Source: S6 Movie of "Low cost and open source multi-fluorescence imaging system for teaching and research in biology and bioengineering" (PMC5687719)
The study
The authors build a cheap imaging device (470 nm blue LEDs, acrylic filters, Raspberry Pi colour camera), make DNA parts for fluorescent proteins excited by the same blue light, write Python code to run time lapses and analyse the images, and test the system on bacterial assays.

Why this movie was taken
It is one of three single-strain time lapses (sfGFP, CyOFP, mBeRFP), recorded separately to characterise each protein's signal in the camera's colour channels. Here E. coli Top10 carrying a constitutive CyOFP1 construct (long Stokes shift protein, excitation 497 nm, emission 589 nm) is plated on LB agar in a petri dish. Single panel: raw-colour view through an amber emission filter, so colour mixes protein emission with background. The printed clock runs from 8.8 to 78.4 h over 210 frames, about 20 min apart; what time zero marks and the temperature during filming are not clearly stated. Scale bar 1 cm.

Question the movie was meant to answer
Where and when do colonies become detectable, how do their size and fluorescence change over time, and what signal do they give in the red and green channels?

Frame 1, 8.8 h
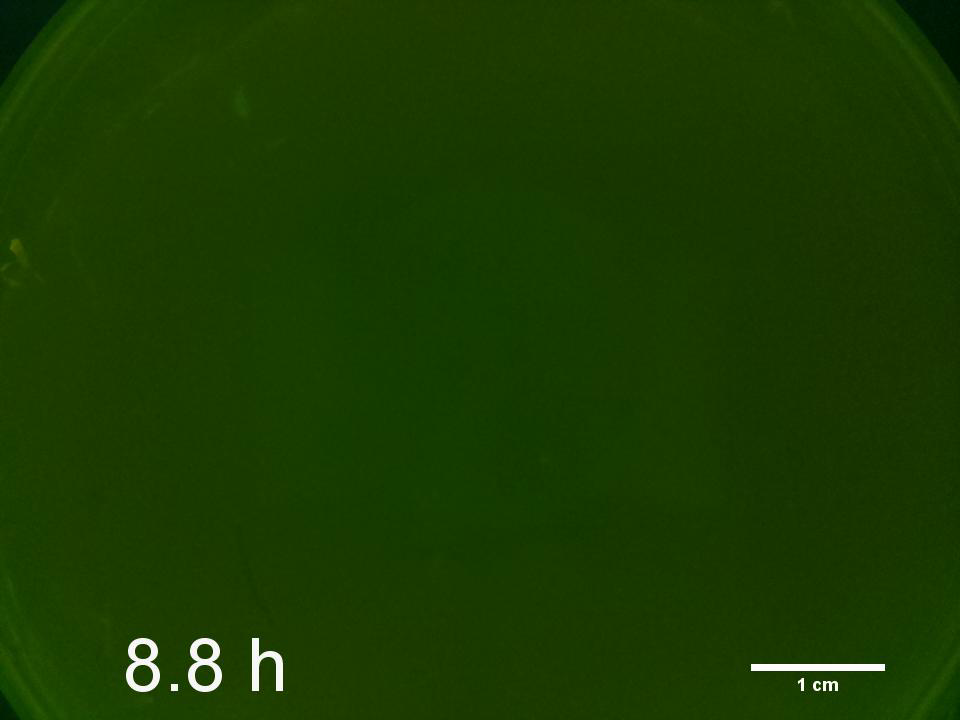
The plate carries E. coli Top10 cells scattered over LB agar, each able to found a clonal colony. The cells take amino acids from the agar and oxygen from the air, divide, and pile into a dome. In modelled and measured E. coli colonies on hard agar, steady outward spread is set mainly by mechanics, as horizontal growth is confined to a thin outer layer and interior cells turn upright, while nutrient and oxygen gradients limit height (PMC6411370, PMC12106844). Every cell makes CyOFP1 constitutively, so no inducer is needed. Its chromophore must mature before it absorbs blue light and emits orange, far enough from excitation to pass the amber filter; maturation is reported to take under 20 min (PMC9815085). Total signal therefore reports biomass multiplied by mature protein per cell, and division lowers only the second term. The experiment asks when that product rises above background, how colonies then grow and brighten, and how the emission divides between the camera's red and green channels.

At 8.8 h no colony is detectable: the agar gives only a dim, smoothly varying glow, probably medium autofluorescence plus leaked excitation light. The founders are probably lagging or already dividing as microcolonies too small or dim to resolve; this frame cannot separate those possibilities, and the unstated temperature leaves the expected growth rate open.

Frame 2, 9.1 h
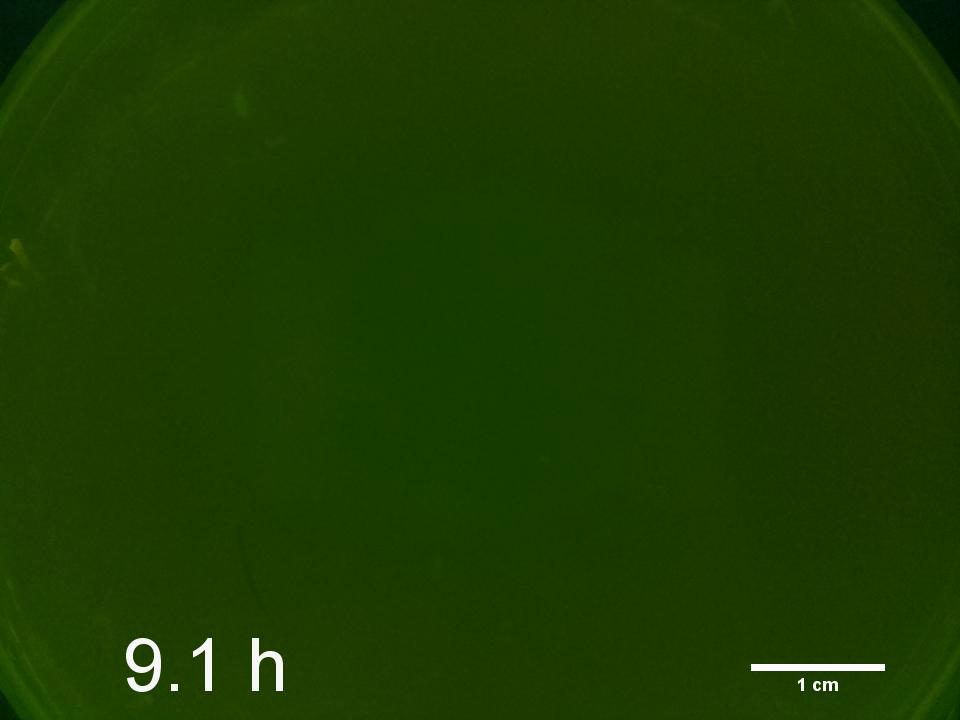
The colonies remain below detection at 9.1 h: no new fluorescent spot rises out of the agar background. The interval is about 20 min, roughly one doubling for E. coli growing at its fastest in rich medium at 37 °C and less than one if the plate is cooler. Even cells dividing at full speed would therefore only about double a microcolony's mature CyOFP1, which may still be lost in the glow of the agar. The lack of change does not show that the cells are idle.

The faint point near the middle of the plate has a counterpart on the sfGFP and mBeRFP plates filmed in the same device, so it belongs to the apparatus and carries no information about the founders. The small rise in background spreads broadly across the agar, so it probably reflects camera or lighting settling and not CyOFP1 accumulating in cells.

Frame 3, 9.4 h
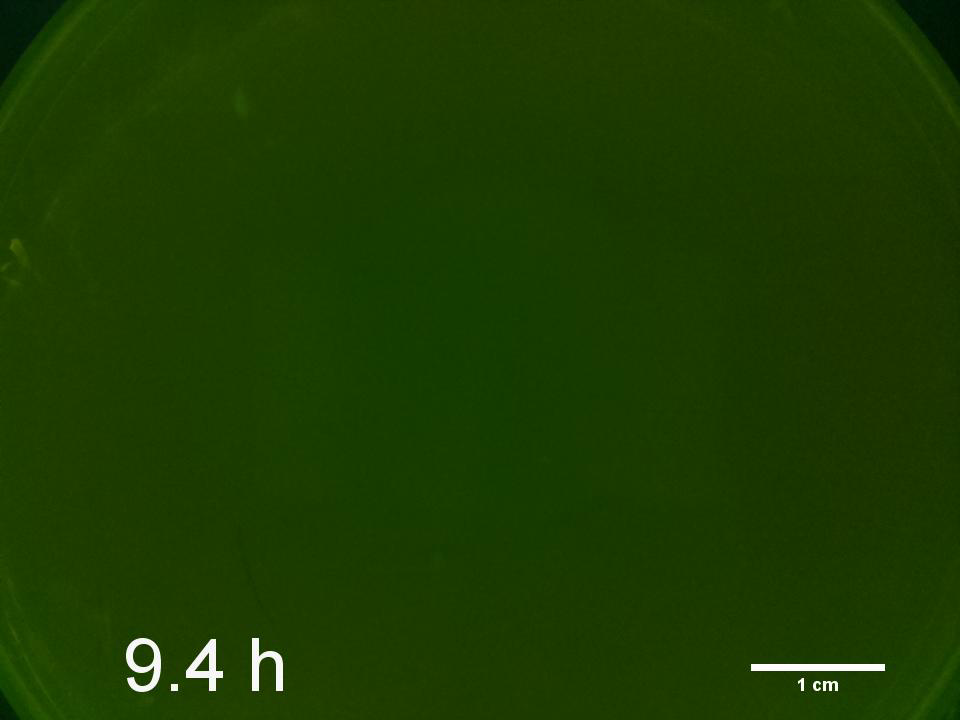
The colonies are still below detection at 9.4 h, and no spot has brightened or widened as a growing clone should.

The scale helps explain the silence. One pixel of this movie spans about 75 µm, so a single-layer microcolony would need very roughly two thousand cells, about eleven doublings from one founder, just to fill it. Founders could therefore be dividing steadily, with CyOFP1 maturing inside them, and still be averaged into the glow of the agar. Lag or slow growth on a cool plate remains equally possible. The agar glow itself hardly changes, so nothing on the plate yet reports protein accumulation.

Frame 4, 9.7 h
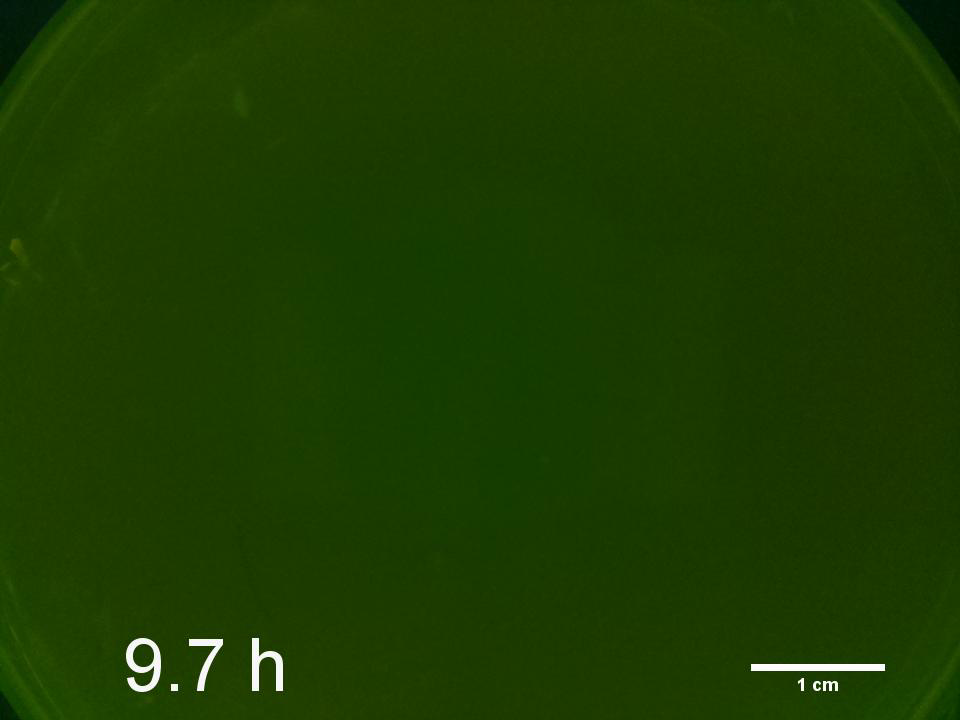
The colonies remain below detection at 9.7 h, with no spot brightening or widening beyond frame-to-frame noise at any place on the agar.

The accumulated wait is now slightly informative. Over the 0.9 h since the first frame, a clone doubling every 20 min would gain between six- and sevenfold in biomass, and in CyOFP1 if maturation kept pace, as its reported maturation of under 20 min would roughly allow (PMC9815085). A clone already close to the edge of visibility should then have emerged, and none has. So the clones either still sit well below the threshold, where they could be dividing at any rate without showing, or are dividing more slowly than that, perhaps on a cool plate or after a long lag.

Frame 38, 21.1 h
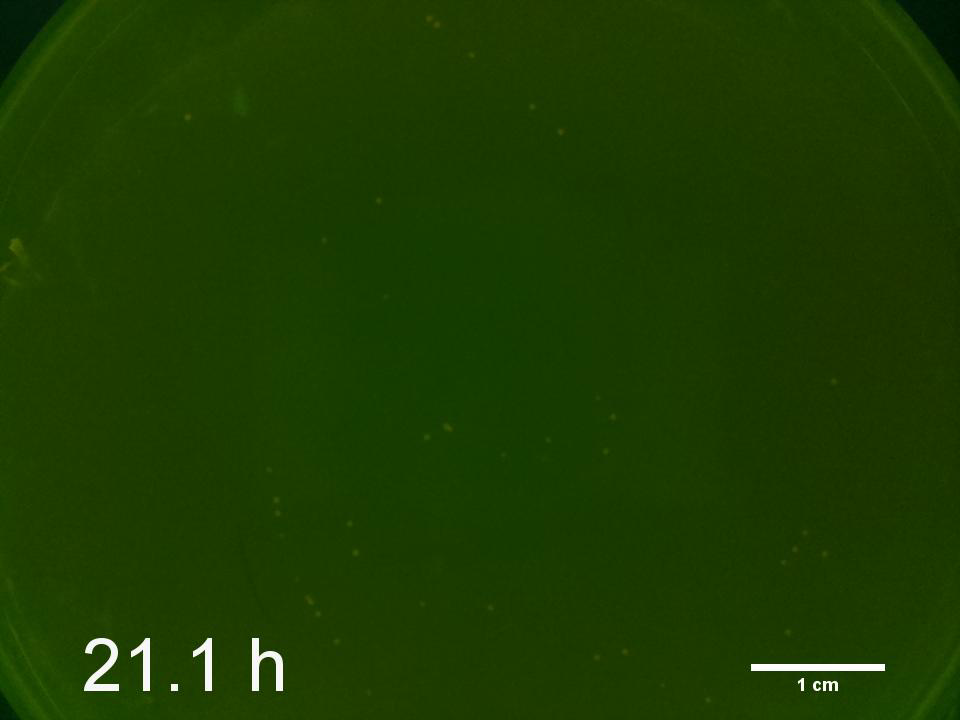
The E. coli founders have now grown into clonal colonies holding enough mature CyOFP1 to rise above the glow of the agar. Roughly forty fixed, discrete points, scattered singly and in small clusters, stand where the agar was blank at 9.7 h. They emerged between about 15 and 20 h, half of them by about 16.5 h, and nearly all brightened further in the last hour. Just after emergence the signal doubles about every 2 h, far slower than the fastest growth in LB. A cool plate, or colonies already limited by crowding and supply inside the dome, could explain that.

The larger colonies look about 0.4-0.6 mm wide, though blur inflates this. If they are dome-shaped, each probably holds around a million cells, or some twenty doublings from one founder. The founders were clearly viable, but the length of any lag remains unknown.

Faint and brighter colonies coexist, and the spread of about 5 h in emergence time probably accounts for much of this. In this movie emergence time does not depend on how many neighbours a clone has, which favours differences in lag or early growth over crowding. Signal rises in both the red and green channels, consistent with CyOFP1's 589 nm emission added to a mainly green-channel background.

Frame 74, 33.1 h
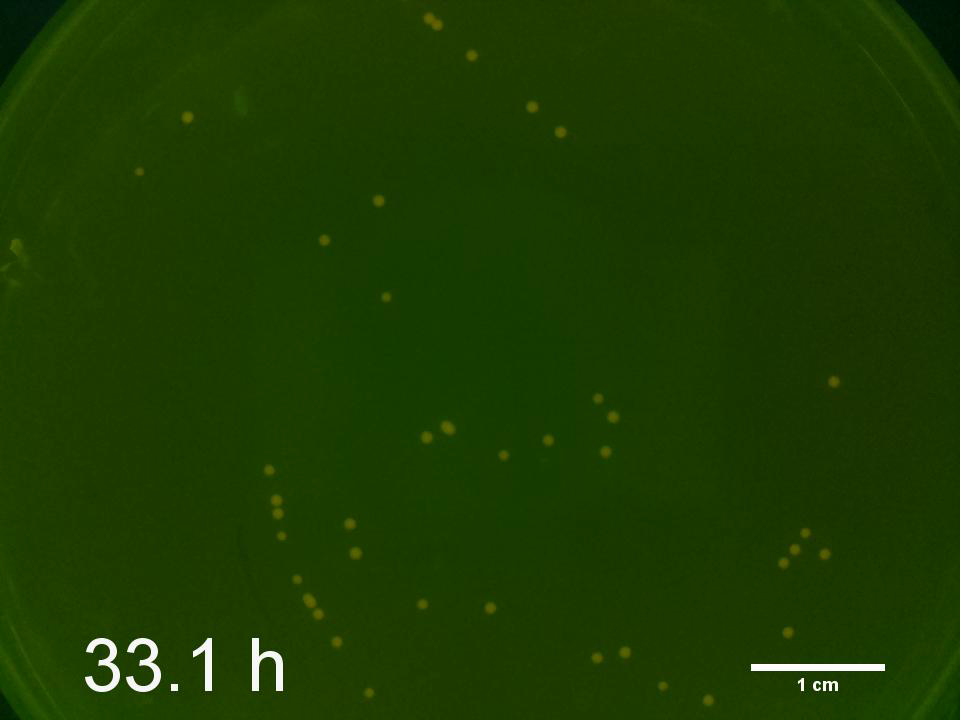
The E. coli clones have kept growing and accumulating mature CyOFP1, but the early doubling that made them visible has given way to slower spread. Most colonies widen from about 0.4-0.6 to 0.9 mm in 12 h, so their edges advance roughly 15-20 µm per hour. Total CyOFP1 signal per colony rises about six- to sevenfold, under three doublings, against some twenty since founding. In E. coli colonies on hard agar, a thin outer layer of flat-lying cells drives such spread while the interior grows upward (PMC12106844); that layer is not resolved here. Signal still climbs by a few per cent within the last hour.

The colonies also shine more strongly above the agar, with red-channel signal now about 1.5 times the green. A thicker dome and more mature protein per cell could each cause the rise.

All clear colonies stand where points were already visible at 21.1 h. One small clone near the plate edge was barely detectable then and now has about two thirds of the typical brightness, running some 5 h behind. With no close neighbour to compete with, it probably lagged longer, supporting lag over crowding as a source of size variation. Across the plate, too, clones that emerged later are smaller now. The closest pairs now touch.

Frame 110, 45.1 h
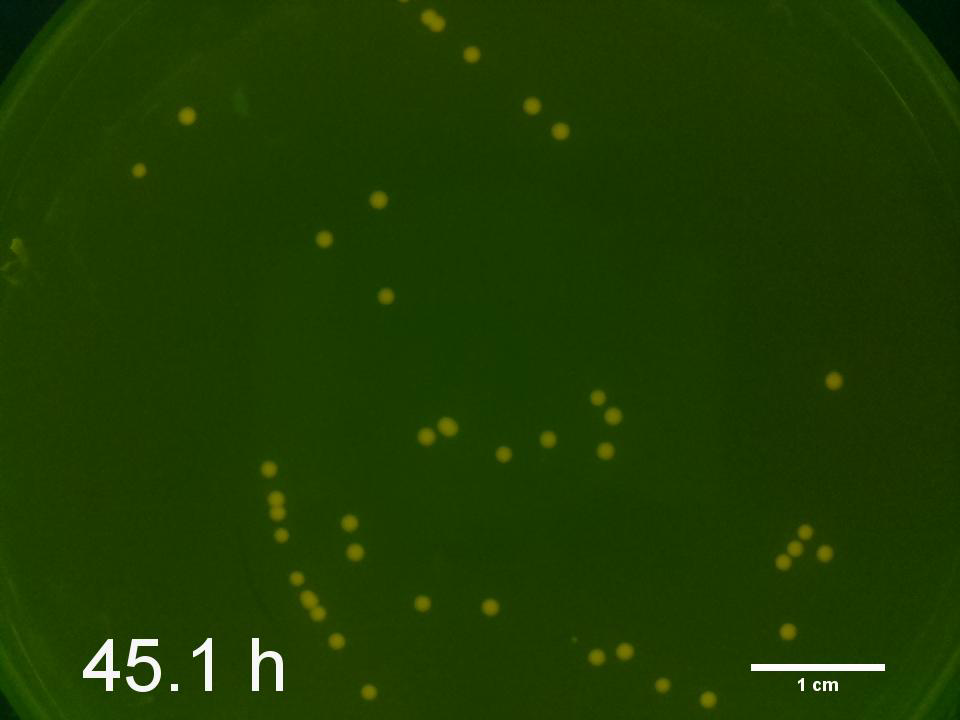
The E. coli clones are still spreading outward at a nearly steady pace while their relative growth slows. Typical colonies widen from about 0.9 to 1.35 mm in 12 h, so their edges again advance roughly 15-20 µm per hour. Total CyOFP1 signal rises about threefold, under two doublings, and matches the volume gain of a dome that keeps its shape. A steady edge with falling relative growth is what spread from a narrow growing margin gives. In other E. coli colonies, mechanics and not nutrient shortage sets that margin (PMC12106844); this movie cannot tell.

The small clone near the plate edge widens by a similar amount, consistent with a delayed start and not slow growth. A new point emerged near the lower colonies at about 40 h and has brightened steadily in place since, doubling every 2-2.5 h as the others did at emergence. It is therefore a very late clone, now as bright as the others were at 21.1 h, about 24 h behind.

Signal per unit area also rises, with red about 1.5 times green. At similar ages sfGFP colonies in this device give almost only green-channel signal and mBeRFP colonies about 3.7 times more red than green, so CyOFP1 lies between them. More neighbouring clones now meet but still show separate centres.

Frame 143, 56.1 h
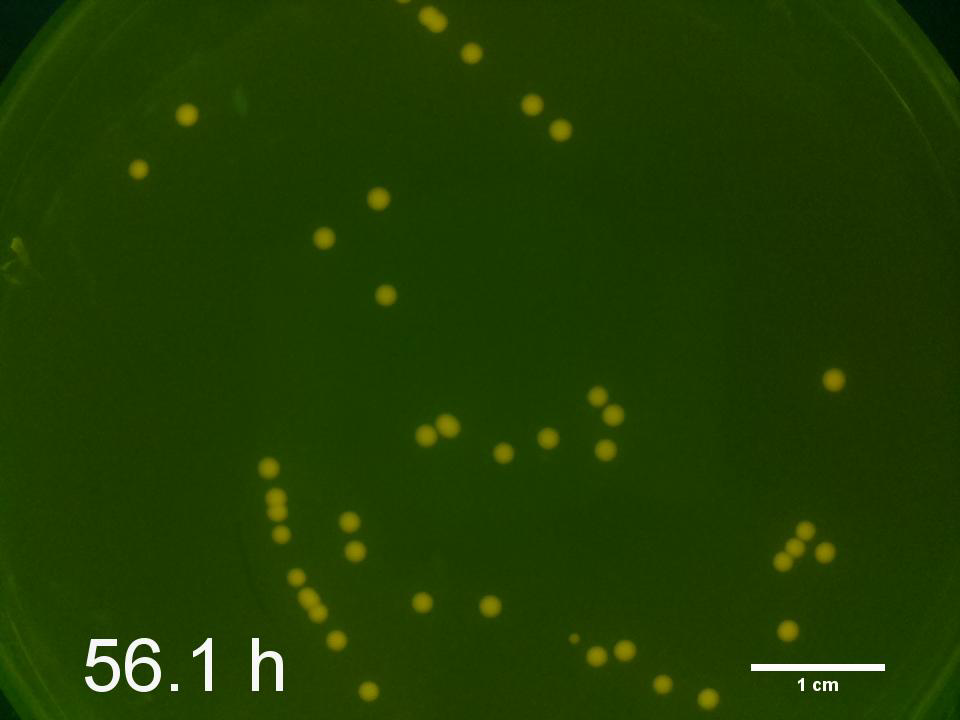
The E. coli clones are still spreading, with at most a slight easing. Typical colonies widen from about 1.35 to 1.7 mm in 11 h, so their edges advance roughly 15 µm per hour, a change from before that is close to measurement error. Total CyOFP1 signal not quite doubles, as expected if the dome shape holds.

The very late clone near the lower colonies has widened from about 0.6 to 0.9 mm and brightened threefold. Its size and brightness now equal those of the main population at 33.1 h, so since emerging it has followed the same course about 23 h late. That argues against a slow-growing variant and for a delayed start: a long-lagging founder or a cell deposited late. Slow division before it became visible cannot be excluded.

Crowded clones now tend to be smaller, while emergence time explains size less well than it did at 45.1 h. Competition for nutrients is a likely cause, though touching neighbours also block each other's spread. They keep distinct centres.

Signal per unit area rises in both red and green channels, nearly in proportion to colony width. Thickening domes with constant CyOFP1 per cell would give this, so extra protein per cell is possible but not required.

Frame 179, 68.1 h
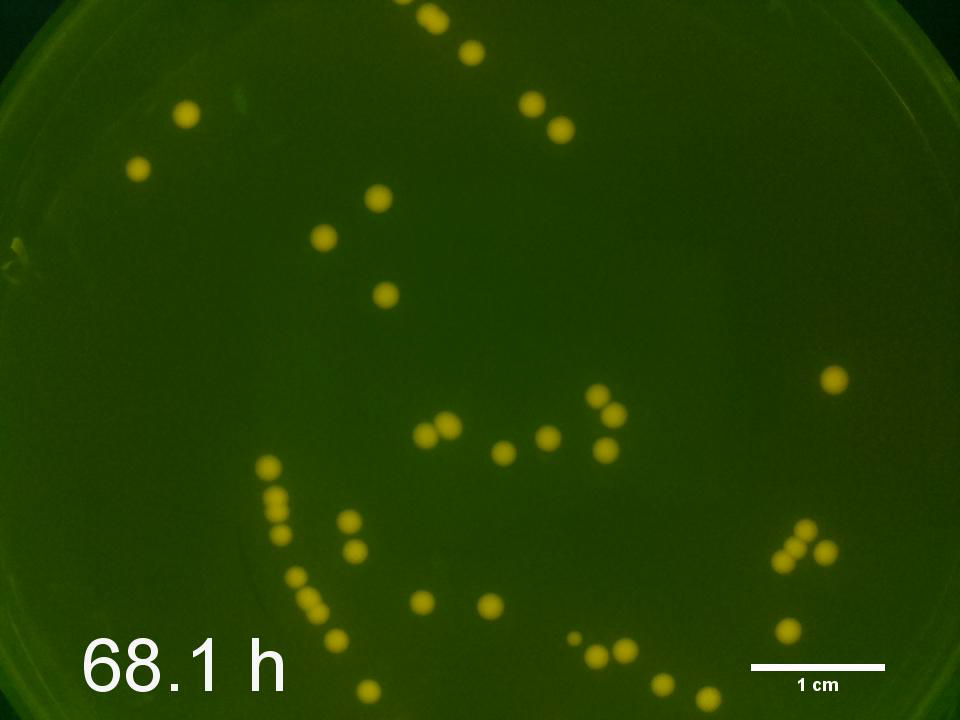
The E. coli clones are still spreading, slightly more slowly. Well-spaced colonies widen from about 1.7 to 2.0 mm in 12 h, so their edges advance roughly 13-15 µm per hour. Total CyOFP1 signal rises about 1.6-fold, less than one doubling, matching the volume gain if dome shape holds.

Clones in the crowded chain gain only about 0.2 mm across their whole bodies, but their free sides, facing open agar, gain nearly as much as isolated clones do. Contact between neighbours therefore accounts for part of the deficit. Across the plate the penalty for crowding has still strengthened, while the effect of emergence time has faded. That favours local depletion alongside contact, and final E. coli colony size is known to follow the area available to each colony (PMC8051089).

The very late clone widens from roughly 0.9 to 1.2 mm, perhaps a two- to threefold volume gain, so the nearby agar still supports growth. Its larger relative gain is what the same edge advance gives a smaller colony.

Colonies also shine somewhat brighter in the same red-to-green proportion, with no sign of CyOFP1 loss. Central signal still scales with colony width, so thicker domes holding stable protein are enough to explain it. No new clones appear, and touching neighbours keep separate centres.

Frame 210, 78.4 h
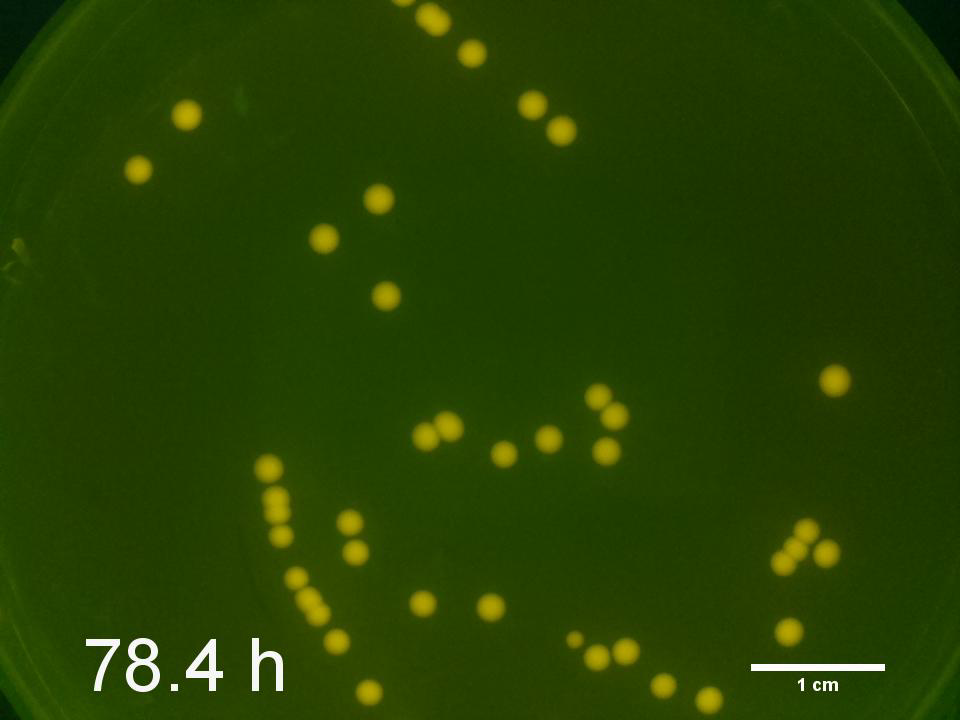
The E. coli clones are still spreading at 78.4 h, but clearly more slowly. Well-spaced colonies widen from about 2.0 to 2.2 mm in 10 h, so their edges advance roughly 10 µm per hour, about half the earlier pace. Total CyOFP1 signal rises only about 1.3-fold, as the dome volume does, so most cells probably now divide little.

The slowing is shared. Free edges of chain clones drop to about the same speed as isolated ones, and the very late clone, some 23 h younger and only about 1.4 mm wide, slows at the same time. Colony age or size alone therefore does not explain it. A plate-wide cause such as nutrient depletion, agar drying or waste build-up is more likely, with crowding adding a modest local penalty. The clones with the nearest neighbours have gained least since 56.1 h.

CyOFP1 signal per unit area rises by about a tenth, in the same proportion of roughly 1.4-1.5 red to green. Mature protein is therefore retained, and slight thickening suffices to explain the rise. No new clones appear, and touching neighbours keep separate centres. Neither size nor fluorescence has clearly plateaued by the end of the movie.

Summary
Each E. coli founder divides on the agar into a clonal dome, and every cell makes CyOFP1 constitutively, so the signal reports biomass multiplied by mature protein per cell. No colony is detectable from 8.8 to 9.7 h, when microcolonies may be too small to resolve. About forty clones emerge between roughly 15 and 20 h, half by about 16.5 h, with signal doubling about every 2 h. One further clone emerges at about 40 h.

Typical well-spaced clones then widen to about 0.9 mm (33.1 h), 1.35 mm (45.1 h), 1.7 mm (56.1 h), 2.0 mm (68.1 h) and 2.2 mm (78.4 h). Their edges advance 15-20 µm per hour at first and about 10 by the end. In other E. coli colonies such steady spread is set mainly by mechanics at a thin margin, and nutrient gradients limit height (PMC12106844). The late slowing, shared by young and old clones, fits a plate-wide limit; neither process is seen directly. CyOFP1 signal per unit area keeps rising, so protein is retained while growth slows.

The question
The movie answers it well for where and when, with a caveat for the exact colour ratio. Where is clear: colonies appear as fixed points, singly and in chains. When is clear as a detection time, about 15-20 h for all but the very late clone. Detection is not the start of growth. Size rises throughout while slowing, and fluorescence rises without a clear plateau. Background-subtracted CyOFP1 signal appears in both channels, with red about 1.4-1.6 times green from about 29 h onward. In the sibling movies sfGFP colonies give almost only green-channel signal and mBeRFP colonies about 3.3-3.7 times more red than green, so CyOFP1 is intermediate. These are stored camera values, and any nonlinear encoding would change the exact ratio.

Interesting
Crowded clones end smaller. At 33-45 h size follows emergence time, but by 68-78 h it follows crowding instead. From 56.1 to 78.4 h, clones in the chain gain about 0.3 mm across and well-spaced ones about 0.5 mm, but on sides facing open agar the chain gains about 0.4 mm, so contact explains part of the gap. Shared nutrient depletion probably explains the rest, though waste could contribute; I am moderately sure. Test: relate growth to neighbour distance on plates of varied nutrient strength and agar depth.

One clone starts about 23-24 h behind the others. Counted from its own emergence, it brightens just as they did and is nearly as wide, so it is a delayed clone and not a slow-growing one. It reaches about 1.4 mm and slows when the rest of the plate does. A long-lagging founder, slow division before detection or a cell deposited late could explain the delay. Test: restreak it and compare its lag with sibling clones, and track founders by microscopy from plating.

Signal per unit area rises even as spreading slows. From 33.1 h central signal stays nearly proportional to width, as a dome of constant shape with constant CyOFP1 per cell would give. Flattening colonies with rising CyOFP1 per cell could give the same result. The rise is clear, but the mechanism is uncertain. Test: measure colony height by confocal or profilometry, measure CyOFP1 per cell by flow cytometry of rim and centre, and block translation late.

